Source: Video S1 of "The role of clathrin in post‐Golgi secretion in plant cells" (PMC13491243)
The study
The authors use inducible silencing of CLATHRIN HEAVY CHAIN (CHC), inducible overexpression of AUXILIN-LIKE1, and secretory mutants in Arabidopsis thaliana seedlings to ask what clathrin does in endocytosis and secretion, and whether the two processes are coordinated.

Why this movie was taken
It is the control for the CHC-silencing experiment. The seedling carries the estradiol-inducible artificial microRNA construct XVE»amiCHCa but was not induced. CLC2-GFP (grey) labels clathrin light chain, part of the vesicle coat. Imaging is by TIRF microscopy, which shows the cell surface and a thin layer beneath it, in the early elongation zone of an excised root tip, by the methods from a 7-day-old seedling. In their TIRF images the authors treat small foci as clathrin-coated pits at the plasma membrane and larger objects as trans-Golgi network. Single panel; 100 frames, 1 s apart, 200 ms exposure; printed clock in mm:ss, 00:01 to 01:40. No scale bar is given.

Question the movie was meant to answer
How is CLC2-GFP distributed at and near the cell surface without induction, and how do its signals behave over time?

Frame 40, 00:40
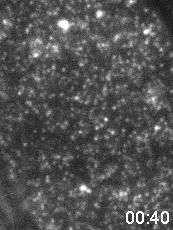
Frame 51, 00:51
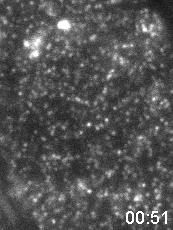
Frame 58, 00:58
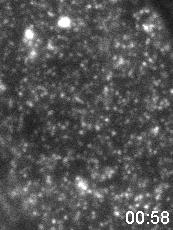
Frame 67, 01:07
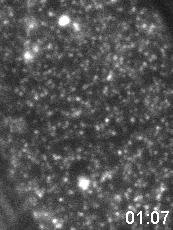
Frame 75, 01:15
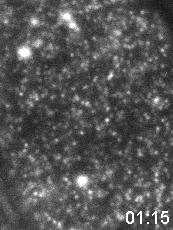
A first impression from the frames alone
Large clathrin bodies build up at the surface late in the movie while the small foci stay dense. The area of very bright bodies falls until about 00:26. It then rises to three to four times its 00:40 value by 01:31-01:40, a larger rise than in their number, so bodies become bigger or brighter as well as more numerous. Small foci show no matching change, so the two clathrin pools appear to vary independently. Possible causes are TGN gathering at secretory sites, slowed removal in an excised root, a light response, slow local approach of cytoplasm to the membrane, or chance. The cause matters because this movie serves as the baseline for the CHC-silenced cell.

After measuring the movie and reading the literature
Bright clathrin bodies accumulate in one control cell
In the single available 100-second recording of an uninduced root cell, bright clathrin-rich bodies near the surface become fewer and then about three to four times more extensive while the small surface pits barely change; seven bodies account for the whole rise, so chance turnover in one cell cannot be told from a real trend.

The missing tests come first: there is one uninduced cell, with no TGN marker, depth control or light-dose series, so neither recurrence nor cause can be settled.

What is seen agrees with the first reader. Bright area falls from 502 to 311 px and reaches 1279 px in the last ten seconds, 3.5 times the frame 31-40 value but 2.5 times the start. After background subtraction, number and mean size each roughly double after 00:40 (3.9 to 8.1 bodies; 44 to 94 px). Without a 12-px edge margin the gain is 3.1-fold and mostly size. Many body pixels are clipped, so bigger and brighter cannot be fully separated.

The foci serve as an internal control. Their amplitude and sharpness stay flat and drift is small, which argues against focus, gain or bleaching. Their density does fall by about 10%, but by tile this does not follow the bodies.

The rise is not cell-wide; centre and right do not join. Seven bodies make all of it: masking them leaves 62 to 68 px. It is shared, since removing the three brightest still leaves 99 to 469 px. Six of the seven gain brightness; three touch the frame margin. By eye some seem to condense from scattered clusters, but the ring around them does not empty as the core grows, so condensation is not supported. Haze rises in the lower field, as if cytoplasm came closer, but falls at top left where bodies also gather. Approach can be a local contributor, not the whole cause.

Sampling is the main limit. Body-pixel overlap is 35% after 20 s and 8% after 60 s, and an unfitted stationary simulation of 3-5 bodies gives a final fourfold rise in 5-26% of runs. Against chance, 15 of 32 bright tracks gain and only 3 fade, an imbalance that the movie's end explains only partly. I therefore put chance turnover at about 0.55. The CHC-silenced movie shows no comparable rise, but it is not a replicate.

The paper names the larger objects TGN and leaves them out of foci counts; no time course was found, and Fig. 2b could not be opened. Clathrin gain on a TGN before release, and later fragmentation, is published for this tissue; large CLC2-GFP bodies in TIRF are known as mobile TGN, with depth-dependent visibility.

Verdict: a real change in one cell, cause untested, probably ordinary. In this cell, snapshots a minute apart differ three- to fourfold in body area.

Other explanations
1) Local approach or redistribution of cytoplasm (about 0.25). For: haze >15 px from bodies rises 7.8 grey levels lower left and 3.9 lower right; signal in the 7-14 px ring around growing bodies rises with the core in most of the 7 (r 0.41-0.95 in 6, 0.01 in 1), though blur spill-over also does this. Against as a full account: haze falls 4.4 at top left where bodies also build; tile-wise body gain vs haze rho 0.23, P=0.18. 
2) Real trend: excision, light dose, gathering at secretory sites (about 0.15). For: monotonic rise, 15 gains vs 3 fades. Against: not cell-wide; begins with a fall; no similar rise in the silenced cell. No secretion, actin or light-dose readout; not excluded. 
3) Focus, gain or display drift (about 0.03). Against: foci amplitude and sharpness flat, middle-field mean 77.9 -> 76.2. 
4) Entry across frame edge: contributes (3 of 7 bodies touch the margin; 4.5x full field vs 3.1x inside), but not the interior rise. 
5) Transfer from foci to bodies (about 0.02): density falls about 10%, but by tile does not track body gain (rho 0.12, P=0.49).

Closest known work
Nearest: PMC7997971 (opened). Root elongation-zone cells: CLC2-mKO often increases on the Golgi-associated TGN before an independent TGN is released, which later fragments. Same: clathrin gain and break-up on single bodies, same tissue. Differs: Golgi and TGN marked, 3D spinning disk, no surface population count. 
PMC7012609 (opened): large CLC2-GFP structures in TIRF are highly mobile EE/TGN, not membrane-attached; actin drugs halt them and give local aggregation. Differs: no time trend in untreated cells in passages read. 
PMC5853057 (opened): brighter out-of-focus CLC-GFP bodies, possibly Golgi/TGN, depend on illumination angle and depth. Same confound; no time trend. 
PMC10656550 (opened): some Golgi bodies pause with cortical compartments; different marker. 
PMC5401915 (opened): automated TIRF of CLC foci; no large bodies in passages read. 
Left as new: only the size of the short-term swing in surface body area (3-4x within about 60 s) in one control cell.

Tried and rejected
Condensation of scattered signal, suggested by eye: ring-versus-core test did not support it. Fixed-threshold comparison with Video S2: its diffuse signal dims (134 -> 119) and drags the area down; background-subtracted area is 204-280 px at threshold 50 without a comparable rise, and falls at lower thresholds. Radius of gyration: uninformative, about 5 px in a fixed window. Approach of the whole cytoplasm: rejected by opposite haze changes top and bottom. One search for light or laser effects on plant TGN gave no direct match.

